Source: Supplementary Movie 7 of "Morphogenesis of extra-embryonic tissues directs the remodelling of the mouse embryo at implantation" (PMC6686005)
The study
The authors film and stain mouse embryos around implantation, cultured outside the mother, to study how the hollow blastocyst becomes the elongated egg cylinder and how the epiblast and the two extra-embryonic tissues (trophectoderm and primitive endoderm) behave meanwhile.

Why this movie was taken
It is part of the basic description of the primitive endoderm, the layer on the epiblast surface that faces the blastocyst cavity. Two E4.5 Lifeact-GFP transgenic embryos are shown side by side; no inhibitor treatment is mentioned. Lifeact-GFP marks filamentous actin, shown here in magenta, and so helps outline cells. It does not distinguish tissues, and no tissue is labelled in the frames. Live implanting embryos were imaged by multiphoton microscopy (25x water objective, 1 µm z-steps); whether each frame is one plane or a projection is not stated. Frames are 5 min apart, 87 time points, about 7 h; no clock is printed. Each panel has a scale bar, its length not given for the movie (20 µm in the paper's figures).

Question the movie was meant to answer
What do primitive endoderm cells look like, and do their shape and arrangement change over time in each embryo?

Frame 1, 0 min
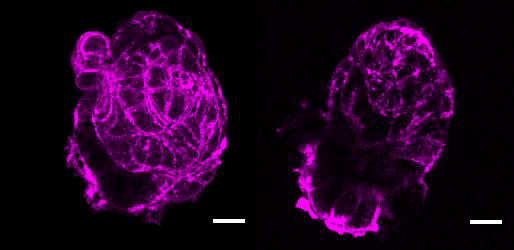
These are two peri-implantation blastocysts, each with an epiblast that will form the embryo proper, a primitive endoderm (PrE) covering its cavity-facing surface, and a trophectoderm shell. In other work, polar trophectoderm over the epiblast gives rise to extra-embryonic ectoderm, mural trophectoderm around the cavity becomes invasive giant cells, and PrE forms visceral endoderm and migratory parietal endoderm. The PrE matures into a polarised epithelium and helps lay down the basement membrane beneath the epiblast. The movie asks whether its cells hold their shape and arrangement as the embryo remodels. Lifeact reports cortical F-actin, so tissue identity here rests on position.

In the left embryo, the inner tissue is already a compact mass bulging into a reduced cavity. Its cavity-facing edge carries a nearly continuous actin line, with cell borders running inward from it, so the probable PrE looks like a cohesive epithelium with an actin-rich free surface. Rounded cells protrude from the flank; their identity is unclear.

The right embryo has a rounded cluster of small cells, probably epiblast, flanked by elongated cells that may include PrE, above a large, dim cavity. Strong actin and short projections mark its far wall, consistent with adhesive mural trophoblast. One time point cannot show movement.

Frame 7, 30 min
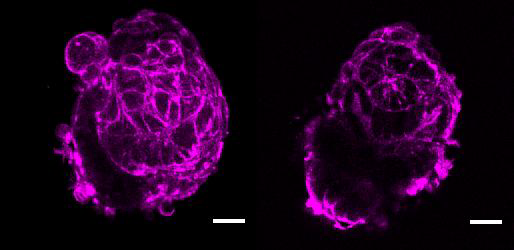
The probable PrE of the left embryo keeps its epithelial organisation: its cavity-facing actin line stays continuous, and roughly parallel borders behind it suggest tall, columnar cells. Neighbours do not visibly exchange places, so adhesion and cortical tension probably hold the sheet together. The rounded flank cells alternate between stacked and swollen outlines, without a sustained change.

In the right embryo, the inner cluster resolves into clearer cells, and by 30 min borders converge on an actin-rich centre. This resembles the rosettes that polarising epiblast forms in other work, but a shift in the imaged plane could also reveal it. A dim tier now separates the cluster from the cavity, making it a better PrE candidate than the elongated flanking cells alone.

The mural wall is livelier. Its projections reshape between frames, and an actin-rich patch appears on the opposite side by 10–15 min and persists, consistent with protrusive, adhesive trophoblast.

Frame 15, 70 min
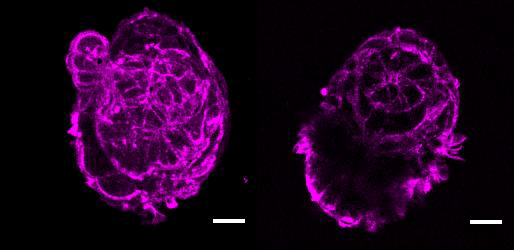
The right embryo's inner cluster now looks more convincingly like an epiblast rosette. Wedge-shaped cells surround an actin-rich centre through most of the interval, and by 70 min they fill nearly the whole circle. That persistence weakens the idea of a brief focal shift, and probably reflects apical actomyosin gathering where polarised cells meet. No open lumen is evident. The dim crescent beneath the rosette, probably PrE, keeps its place against the epiblast.

In the left embryo, the probable PrE remains a continuous sheet, but its smooth cavity-facing border becomes scalloped at 65–70 min. Individual cells may be doming their free surfaces, though a small plane shift could do the same. A thin mural wall and a rounded compartment now appear across the narrow cavity; whether they moved or entered the plane is unclear. The protruding flank cells show an internal border from 50 min, too ambiguous to call division.

Mural trophoblast keeps remodelling its protrusions in both embryos, with a spiky actin fan on the right embryo's flank at 70 min.

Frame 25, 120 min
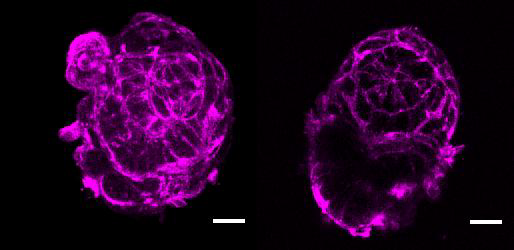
The probable PrE remains a cohesive epithelium in both embryos, with no visible neighbour exchange. In the left embryo, its cavity-facing border is smooth again by 80 min and largely stays so, so the earlier scalloping was not lasting doming. Long, roughly parallel borders still suggest columnar cells, probably held by adhesion and cortical actin tension. A rounded cell outline deeper in the mass at 110 min could be mitotic rounding, but no division follows.

In the right embryo, the epiblast rosette persists, sharpest around 105–110 min, without a clear lumen. Faint borders cross the dim crescent beneath it from about 100 min and divide it into a row of a few cells, which supports reading it as PrE, about 15 µm deep if the scale bar is 20 µm. Its lower actin border becomes more distinct from 95 min, through maturation or better focus; a fainter arc below that border remains unidentified.

Mural trophoblast forms bright, short-lived bulges, notably at 85–95 min, consistent with rapid cortical actin turnover. The left embryo's protruding flank cells gain F-actin signal from about 105 min; their fate is unclear.

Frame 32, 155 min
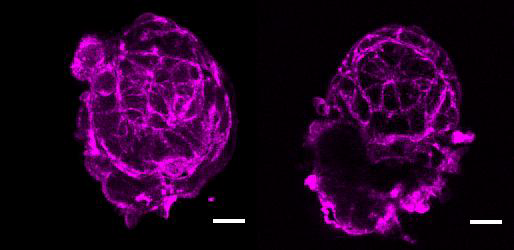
The probable PrE keeps its epithelial architecture in both embryos while the mural trophoblast reorganises its cortex. In the left embryo, the cavity-facing sheet remains continuous, without visible neighbour exchange. Deeper cells show borders fanning from an actin-rich focus through much of the interval, possibly a second epiblast rosette seen obliquely.

In the right embryo, faint borders still divide the dim crescent into a single row of cells between the rosette and the strong actin line, so the crescent is the best PrE candidate, and its depth stays near 15 µm. The band below that line now looks cellular too, with dark, nucleus-sized areas by 145–155 min. It may be more PrE cut obliquely, or endoderm cells lying toward the cavity; actin alone cannot tell. The rosette persists without a clear lumen.

The right embryo's mural wall progressively gains actin-dense lobes on the flank below the PrE, especially from 150 min. Their accumulation suggests contractile or protrusive trophoblast, although stressed, blebbing cells could look similar. The left embryo's protruding flank cells lose their internal ring and some F-actin signal by 145 min, so their earlier gain was transient.

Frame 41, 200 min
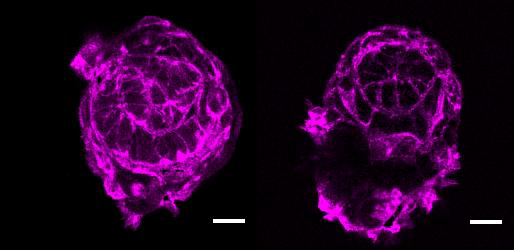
The probable PrE stays columnar and cohesive while F-actin builds at its cavity-facing side. In the left embryo, a palisade of tall cells becomes distinct between a rounded inner boundary and a cavity-facing band. That band thickens and looks double by 185–200 min, and by 200 min actin-rich pegs stand along it between darker cell bodies. This probably reflects apical actomyosin reinforcing junctions, though a plane shift may contribute. I see no clear neighbour exchange.

The right embryo has the same layout: faint borders cross the PrE crescent, notably at 190 min, between the smooth-edged rosette and the strong actin line, and the crescent keeps its depth of about 15 µm. The rounded profiles below it change shape and remain unidentified; compression sharpens some of their edges. The rosette persists without a clear lumen.

Mural trophoblast keeps remodelling: the right embryo's lower-flank lobes fluctuate rather than accumulate steadily, while a spiky actin cluster forms on the opposite flank from about 185 min. The left embryo's protruding flank cell shrinks in outline by 200 min, its fate unclear.

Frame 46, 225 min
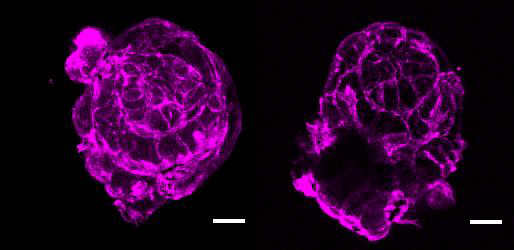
The probable PrE keeps its cohesive, columnar form, and the right embryo now supports reading the crescent as PrE. From 210 min clearer borders divide it into cells between the rosette and the cavity-facing actin line, which holds until 220 min. In the left embryo the palisade and its actin-rich pegs persist. A rounded outline appears within it, clearest at 225 min, possibly a cell rounding for mitosis, but no division is visible.

Beside the right embryo's PrE, thin-walled rounded profiles appear from 210–220 min and look like a group of cells by 225 min. They could be trophoblast or endoderm starting to spread along the mural wall, but I see no cell travel there.

Between 220 and 225 min both embryos change abruptly: the actin line breaks up, extra borders appear across the rosette, and the left embryo's flank cells look larger and brighter. Such a simultaneous step suggests a plane shift rather than remodelling. Mural protrusions continue to turn over.

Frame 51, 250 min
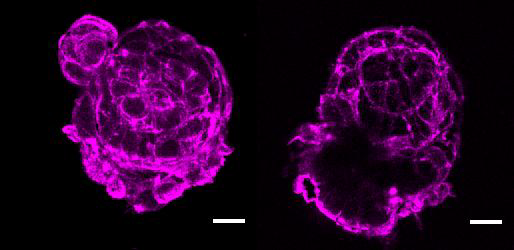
The probable PrE stays a tiered, cohesive layer in both embryos, with no clear neighbour exchange. In the left embryo its cells look squarer by 245–250 min, above a flatter, nearly continuous actin band. They may have shortened, but the left inner tissue changes in one step at 250 min, so a different section through columnar cells is likelier. In the right embryo, long borders still cross the side of the crescent nearest the grouped rounded cells, while its cavity-facing actin line remains fragmentary.

The right epiblast loses its clear rosette pattern after 230 min: borders no longer converge on one centre, and no lumen opens. The actin arc on its polar side persists apart from a dip at 245 min, so this embryo makes no matching jump at 250 min; the rosette may have left the plane earlier, with the 225-min shift, rather than depolarised. The left flank cells brighten and enlarge from 225 min onward over several frames, from a bright cap to large, ring-like outlines, which makes some real swelling likely even if drift alters their outlines. A rounded cell in the left inner mass shows no division.

Right mural trophoblast turns a dense actin patch into a persistent hollow loop from 235 min, and a distal bulge flattens by 250 min.

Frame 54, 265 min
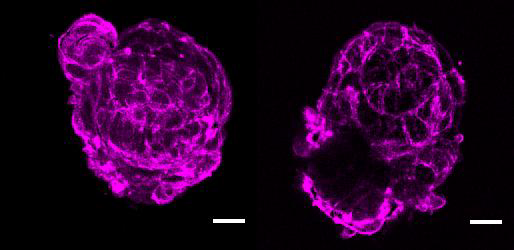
The probable PrE stays a cohesive layer in both embryos, with no visible neighbour exchange, so its architecture outlasts rapid actin changes in the surrounding trophoblast. In the left embryo, the thick actin band still lines the cavity-facing side. One PrE-tier cell looks round at 255 min but not at 260 min, too brief to call mitosis. The squarer cells noted earlier are not a clear trend, since the tier again looks deep and finely striped by 265 min. In the right embryo, tall cells are sharply bounded between the epiblast and the cavity-facing line.

The right epiblast keeps its smooth, rounded boundary, probably marking its basal surface, but its borders do not re-form a rosette and no lumen opens. The rounded cell in the left inner mass is lost from view by 265 min without a visible division.

Right mural trophoblast closes its hollow loop into a dense knob by 260 min, while the spiky fan nearer the PrE condenses into actin-rich clumps. This probably reflects protrusion and retraction, although blebbing remains possible.

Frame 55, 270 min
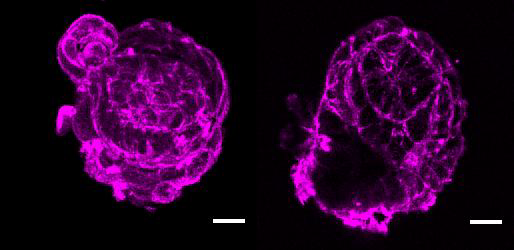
The epiblast of the right embryo again shows rosette organisation: wedge-shaped cells converge on an actin-rich focus off the centre, inside a sharp, smooth basal boundary, with no clear lumen. Its return within one frame supports drift as the reason the pattern was lost after 230 min, rather than cells depolarising and rebuilding polarity. Both embryos change at once here, so this step is also probably largely a shift in the imaged plane.

The probable PrE therefore gives no firm sign of rearrangement. In the left embryo, it remains a finely striped, columnar tier bounded by a continuous cavity-facing actin line. In the right embryo, that line is lost from view and short actin branches meet the epiblast's basal boundary, probably PrE cell borders cut obliquely.

Right mural trophoblast shows dense actin on the flank and distal wall, and a hooked, actin-rich projection appears on the left embryo's flank. Rapid protrusion or blebbing could contribute, but drift prevents separating them.

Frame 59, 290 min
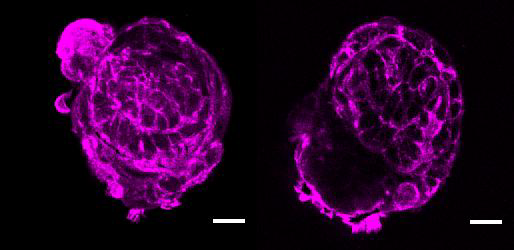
The probable PrE holds its columnar arrangement, and the left embryo gives the best evidence yet that neighbours stay put. One actin-rich peg, probably a reinforced border between two PrE cells, keeps its place on the cavity-facing band from 270 to 290 min, flanked by dark cell bodies. By 290 min a curved boundary again separates this palisade from the inner mass, where borders fan from an actin focus at 280–285 min, as a second epiblast rosette might. A narrow cleft, probably remaining cavity, separates the PrE flank from mural cells.

In the right embryo, the rosette and short actin branches in the PrE persist to 285 min. At 290 min rounded and polygonal cells replace the rosette throughout the inner mass in one step, again more like a plane shift or tilt than lost polarity. A rounded cell becomes distinct near the PrE–mural junction from 280 min, without visible division.

Right flank trophoblast passes from loop to knob to thin fragments, consistent with rapid protrusion turnover or blebbing.

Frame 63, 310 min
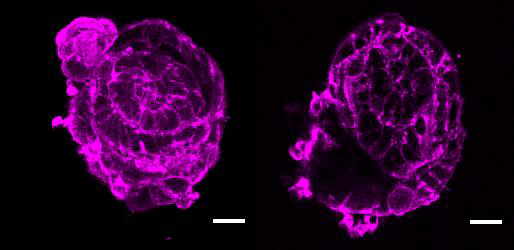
The probable PrE stays a layer of tall cells against the epiblast in both embryos, with no visible neighbour exchange. The left embryo's actin-rich peg still stands on the cavity-facing band, now over 40 min, though borders beside it fade by 310 min. In the right embryo, large, elongated PrE cells sit beneath the beaded epiblast boundary, their free surfaces only faintly outlined and some gently domed.

The left epiblast gathers wedge-shaped cells around an actin-rich centre, supporting the rosette suspected earlier. The right epiblast again shows borders meeting near its centre at 300–305 min, then less clearly, so the loss at 290 min was probably a plane effect. Neither shows a clear lumen.

At the right PrE–mural junction, the rounded cell stays spherical through 310 min without dividing, so mitosis remains unproven. The mural wall looks continuous until 300 min, then resolves into separate actin-rich clumps and loops. Trophoblast may be retracting and re-protruding, but blebbing or drift could also break its outline.

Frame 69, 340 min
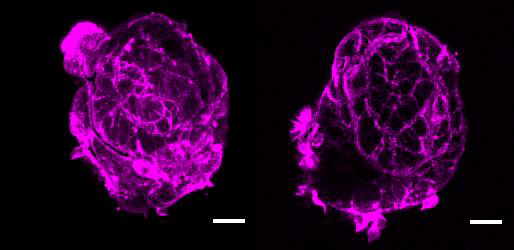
The right PrE reaches its tallest and then begins to shorten as the epiblast is displaced toward the cavity. If the scale bar is 20 µm, its tall cells span about 30 µm from epiblast to cavity until 325 min, but only 25 µm by 340 min. The cavity-facing actin contour stays put and sharpens, with borders fanning to reach it, while both the polar and distal edges of the epiblast start moving distally. The tissue over the pole thickens slightly over the same minutes, so growing polar trophectoderm may be pushing the epiblast into the PrE, as trophectoderm does in other mouse embryos (PMC7816124). The smooth drift argues against a single focus jump, though slow tilt remains possible. I see no neighbour exchange.

In the left embryo, finely striped, columnar PrE cells line a narrow cleft that extends along the flank by 340 min, either residual cavity opening or more of it entering the section.

The right epiblast has borders meeting near its centre, still without a clear lumen. The left rosette gives way to a ring-like outline from about 330 min, probably an oblique section. The right junctional rounded cell loses its outline by 315 min without visible division. Mural trophoblast forms a nearly continuous wall until 325 min, then a compact ball and spiky clumps, consistent with protrusion turnover or blebbing.

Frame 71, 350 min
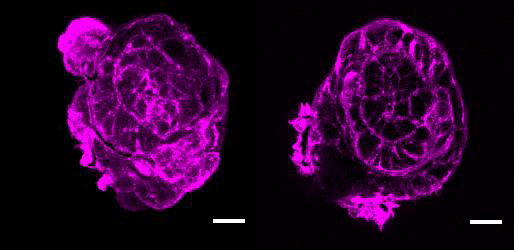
The right PrE flattens quickly as the epiblast moves into it. The layer falls to about 20 µm deep by 350 min because the epiblast's distal edge advances about 5 µm in 10 min while the cavity-facing contour barely moves. The epiblast keeps its height, and the tissue above it reaches nearly 18 µm, so expansion of the polar trophectoderm probably displaces it; slow tilt could contribute. Within the PrE, several narrow, wedge-shaped profiles reach the contour by 350 min, with a broader, rounder cell on either side. The broad cell nearer the mural flank was already there at 340 min, so it did not just arrive. Such narrow profiles may be squeezed cells, or folded lateral membranes cut in section. The other broad cell gains a curved actin outline from 345 min but does not divide.

The right epiblast shows narrow cells meeting along a midline, still without a clear lumen. In the left embryo, the PrE cleft and palisade persist, while the inner ring gives way to a cluster of small actin-outlined cells at 350 min, probably a plane change.

Right mural trophoblast opens its flank ball into a spiky loop and broadens its distal clump. The wall between them fades from view, through retraction or drift.

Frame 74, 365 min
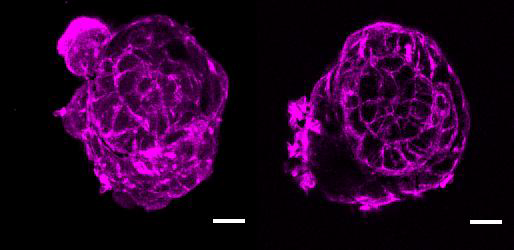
The right PrE stays a single layer but keeps losing height, to about 18 µm by 365 min, while its smooth cavity-facing contour holds its position. The fan of narrow profiles persists but now lies more toward the flank away from the mural clumps; the broad cell near the mural flank remains. The tissue over the pole thickens to about 19 µm, with tall actin-rich borders now crossing it. This fits polar trophectoderm becoming a taller epithelium and pressing the epiblast distally, although Lifeact does not identify the tissue.

PrE cells in the left embryo look less uniform. An actin-rich focus appears inside that layer beside the cleft at 355 min, and by 360–365 min oblique borders outline broad, wedge-shaped cells where fine parallel borders stood. Much of the left inner tissue changes in the same step at 355 min, so an oblique section is more likely than reshaping. The actin-rich peg stays in place nearby, so wholesale neighbour exchange is unlikely.

The right epiblast again gathers borders on an actin-rich focus, off-centre toward the PrE, by 360–365 min, without a clear lumen. The left epiblast's small-cell cluster gives way to larger outlines, probably a plane change.

Right distal trophoblast flattens from a spiky clump into a thin wall by 360 min, while the flank loop breaks into clumps. This fits protrusion retraction, with drift or blebbing still possible.

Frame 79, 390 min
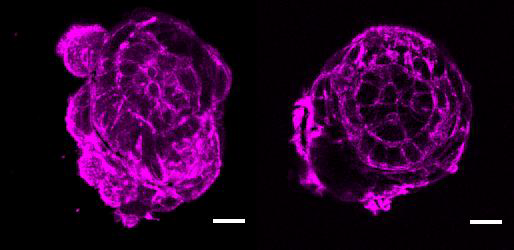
The right PrE changes from narrow, tall profiles to squarer cells while remaining one layer. The fan of narrow profiles is confined to one side at 370–375 min and gone by 380 min, leaving about four block-like cells that keep roughly the same order through 390 min. Lateral borders now stand about 9–12 µm apart, against 6–9 µm before, and the layer is only 15–16 µm deep, half its depth at 325 min. The tissue over the pole meanwhile exceeds 21 µm. A different cut could change apparent cell width, but the gradual, continuing loss of depth makes real flattening likely. In other work, PrE cells stretch as a result of trophectoderm morphogenesis (PMC8318228). I see no neighbour exchange.

In the left embryo, the cleft persists and an actin-rich peg stays beside it. The wedge-shaped outlines noted earlier give way to rounded ones at 380 min and a thick actin arc at 385 min, gone by 390 min. Mitotic rounding is possible, but no daughters appear.

The right epiblast shows converging borders again at 380 min, then larger outlines, without a clear lumen.

Left mural trophoblast extends hooked projections at 370–375 min that shrink by 380–385 min; broad, granular bulges appear at 390 min, through blebbing, spreading or drift. Right distal trophoblast extends a tuft by 375–380 min, then compacts it into a knob.

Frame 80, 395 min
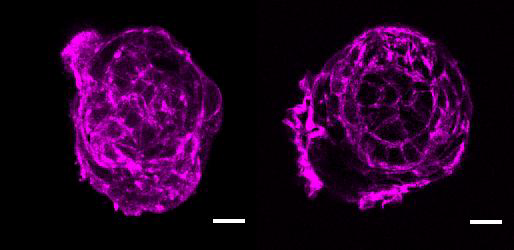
The PrE of the right embryo keeps its epithelial order: the row of block-like cells still sits between the smooth epiblast boundary and the cavity-facing contour, with no visible neighbour exchange. Just above them, several epiblast borders now fan from a focus near the centre, so rosette-like organisation is again in view, without a clear lumen.

Because this interior holds almost still, the change in its mural trophoblast is more likely to be real. Flank cells push out irregular, actin-rich spikes while the distal knob spreads into a flat plate, consistent with fast protrusion turnover, though blebbing remains possible.

The left embryo changes throughout in one step. Its outline narrows, the rounded flank cell becomes a ragged cap, the granular bulges disappear, and the peg and most of the cleft are lost beneath layered actin arcs. The embryo probably shifted or tilted, perhaps with some contraction, so the 390-min bulges should not be read as sustained spreading, nor the lost peg as PrE rearrangement.

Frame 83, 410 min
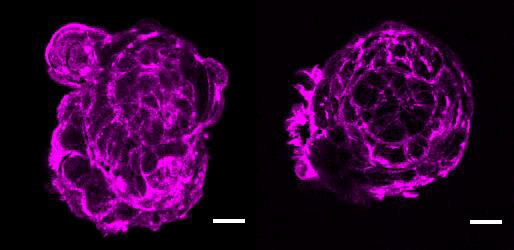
The right PrE is now a low row of broad cells beneath the epiblast, about 13–14 µm deep, while the tissue over the pole thickens to about 25 µm. One cell next to the epiblast's distal tip spans about 20 µm by 405 min, where a border had divided that stretch at 395 min. Stretching would widen cells this way, but the border may simply have left the section, so width is weaker evidence than the steady loss of depth. Its neighbour looks rounder at 410 min, without visible division. I see no neighbour exchange. Narrow epiblast wedges converge clearly on the rosette centre, still without a clear lumen.

The left PrE shows its columnar form again: by 410 min tall, finely striped cells stand beside a narrow cleft with an actin-rich focus at its edge, after broad, wedge-shaped outlines at 400–405 min. The return within one frame supports a tilt or plane shift as the cause of the 395-min loss, rather than PrE cells rebuilding the layer. Large dark mural compartments reappear in the same step, so they cannot be read as sudden swelling. The protruding flank cell rounds up more gradually, from a cap to a near-sphere by 405 min, so some real expansion is possible before its concentric rings appear at 410 min.

Right flank trophoblast keeps reshaping its actin-rich spikes while its distal plate thins, consistent with protrusion turnover, though blebbing remains possible.

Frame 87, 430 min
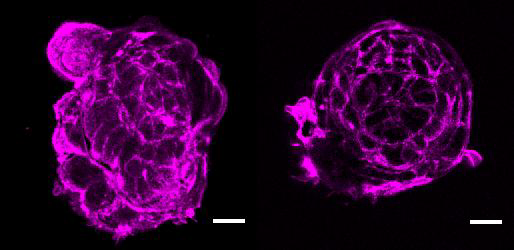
The PrE ends the movie as a cohesive single layer in both embryos, but with different cell shapes. In the right embryo it stays low, about 13–14 µm deep, and curves around the distal side of the epiblast, while the tissue over the pole reaches nearly 30 µm and shows tall, actin-rich borders. The epiblast now lies well away from the pole, about 20 µm farther than at 325 min. This fits polar trophectoderm expansion displacing the epiblast and stretching or compressing the PrE; the movie shows the tissues change together but does not test the force.

In the left embryo, tall cells with curved, nearly parallel borders line the cleft from 415 to 430 min, and the actin-rich focus at its edge persists. With no comparable thickening over its pole, its PrE remains columnar, although plane shifts could hide small rearrangements. One PrE-tier cell looks round at 425 min and fainter at 430 min, without dividing. I see no neighbour exchange in either embryo.

The right rosette's narrow wedges give way to fewer, larger outlines by 430 min, still without a clear lumen, probably in a different section.

Right flank trophoblast gathers its spikes into two dense clumps, one with long projections at 425 min that are mostly gone by 430 min, while a hooked projection appears on the opposite flank. Rapid protrusion and retraction fits, though blebbing remains possible. The left embryo's protruding flank cell gains F-actin signal, its fate unresolved.

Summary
Around implantation, the primitive endoderm (PrE) covers the epiblast's cavity-facing surface, polar trophectoderm covers its other side, and mural trophoblast encloses the cavity. These identities rest on position, since Lifeact-GFP reports only F-actin. In the left embryo, the probable PrE was a cohesive sheet from 0 min, a palisade of tall cells with actin-rich pegs by 200 min, and still columnar at 430 min. In the right embryo, a PrE crescent divided by faint borders was visible by about 100 min. From about 330 min the right embryo remodelled gradually: tissue over the pole thickened from about 14 to 29 µm, the epiblast moved about 20 µm away from the pole at its polar edge and about 10 µm distally at its far edge, and the PrE fell from about 30 µm deep to 13–14 µm (taking the scale bar as 20 µm). Its tall, narrow profiles gave way to block-like, then broader cells. The right epiblast repeatedly showed rosette organisation from about 30 min, without a clear lumen. Mural trophoblast remodelled its actin throughout, through protrusion or blebbing, and the right cavity shrank in section. Abrupt changes in both embryos at 225 and 270 min, and in the left alone at 250, 355 and 390–410 min, were probably mostly plane shifts.

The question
Largely answered for shape, partly for arrangement. PrE cells form a single cohesive layer with a cavity-facing actin contour. They are tall and columnar in the left embryo and in the right one until about 325 min. In the right embryo they then shorten to about half that depth and become squarer as the polar tissue thickens and the epiblast advances, while the PrE's cavity-facing surface hardly advances. The fall in depth is smooth over 100 min, so one plane jump cannot explain it, though slow tilt could contribute. In other work, trophectoderm growth stretches PrE cells (PMC8318228) and pushes the epiblast toward the cavity (PMC7816124). The left embryo, with no comparable polar thickening, serves as a before-expansion comparison; its apparent shape changes mostly come in steps with plane shifts. I saw no neighbour exchange, departure from the layer or confirmed division, but cells cannot be followed individually throughout. The step in apparent right PrE depth from 15 to 29 µm at 270 min accompanies a plane shift and should not be read as growth.

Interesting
1. Polar thickening, epiblast displacement and PrE flattening begin within about 15 min of each other in the right embryo. Polar trophectoderm may push the epiblast and flatten the PrE; PrE spreading or tilt could also contribute. I am fairly sure of the timing in this section, but unsure of the cause from one embryo. CDX2 and GATA6 staining, full-volume segmentation, and local ablation of the polar tissue or actomyosin inhibition would test it.

2. The right embryo becomes shorter and rounder after about 340 min as its mural wall approaches the PrE. The cavity's visible area falls from about 2,400 µm² at 0 min to about 1,300 µm² at 300 min and 700–900 µm² after 360 min, although the 270-min plane shift affects this comparison. Fluid loss, mural contraction or inner-tissue advance could cause this. I am fairly sure of the change in section, but unsure of volume. A luminal dye, pressure recordings and myosin inhibition would separate these explanations.

3. The epiblast rosette focus is sometimes off-centre, toward the PrE at 365 min, and no lumen appears. In other work, podocalyxin patches become focal before they merge into one lumen (PMC7816124), so this epiblast may be at that earlier stage. Confidence is moderate for the rosette, low for a real shift of its focus. Live PAR6 or podocalyxin imaging in 3D would test it.

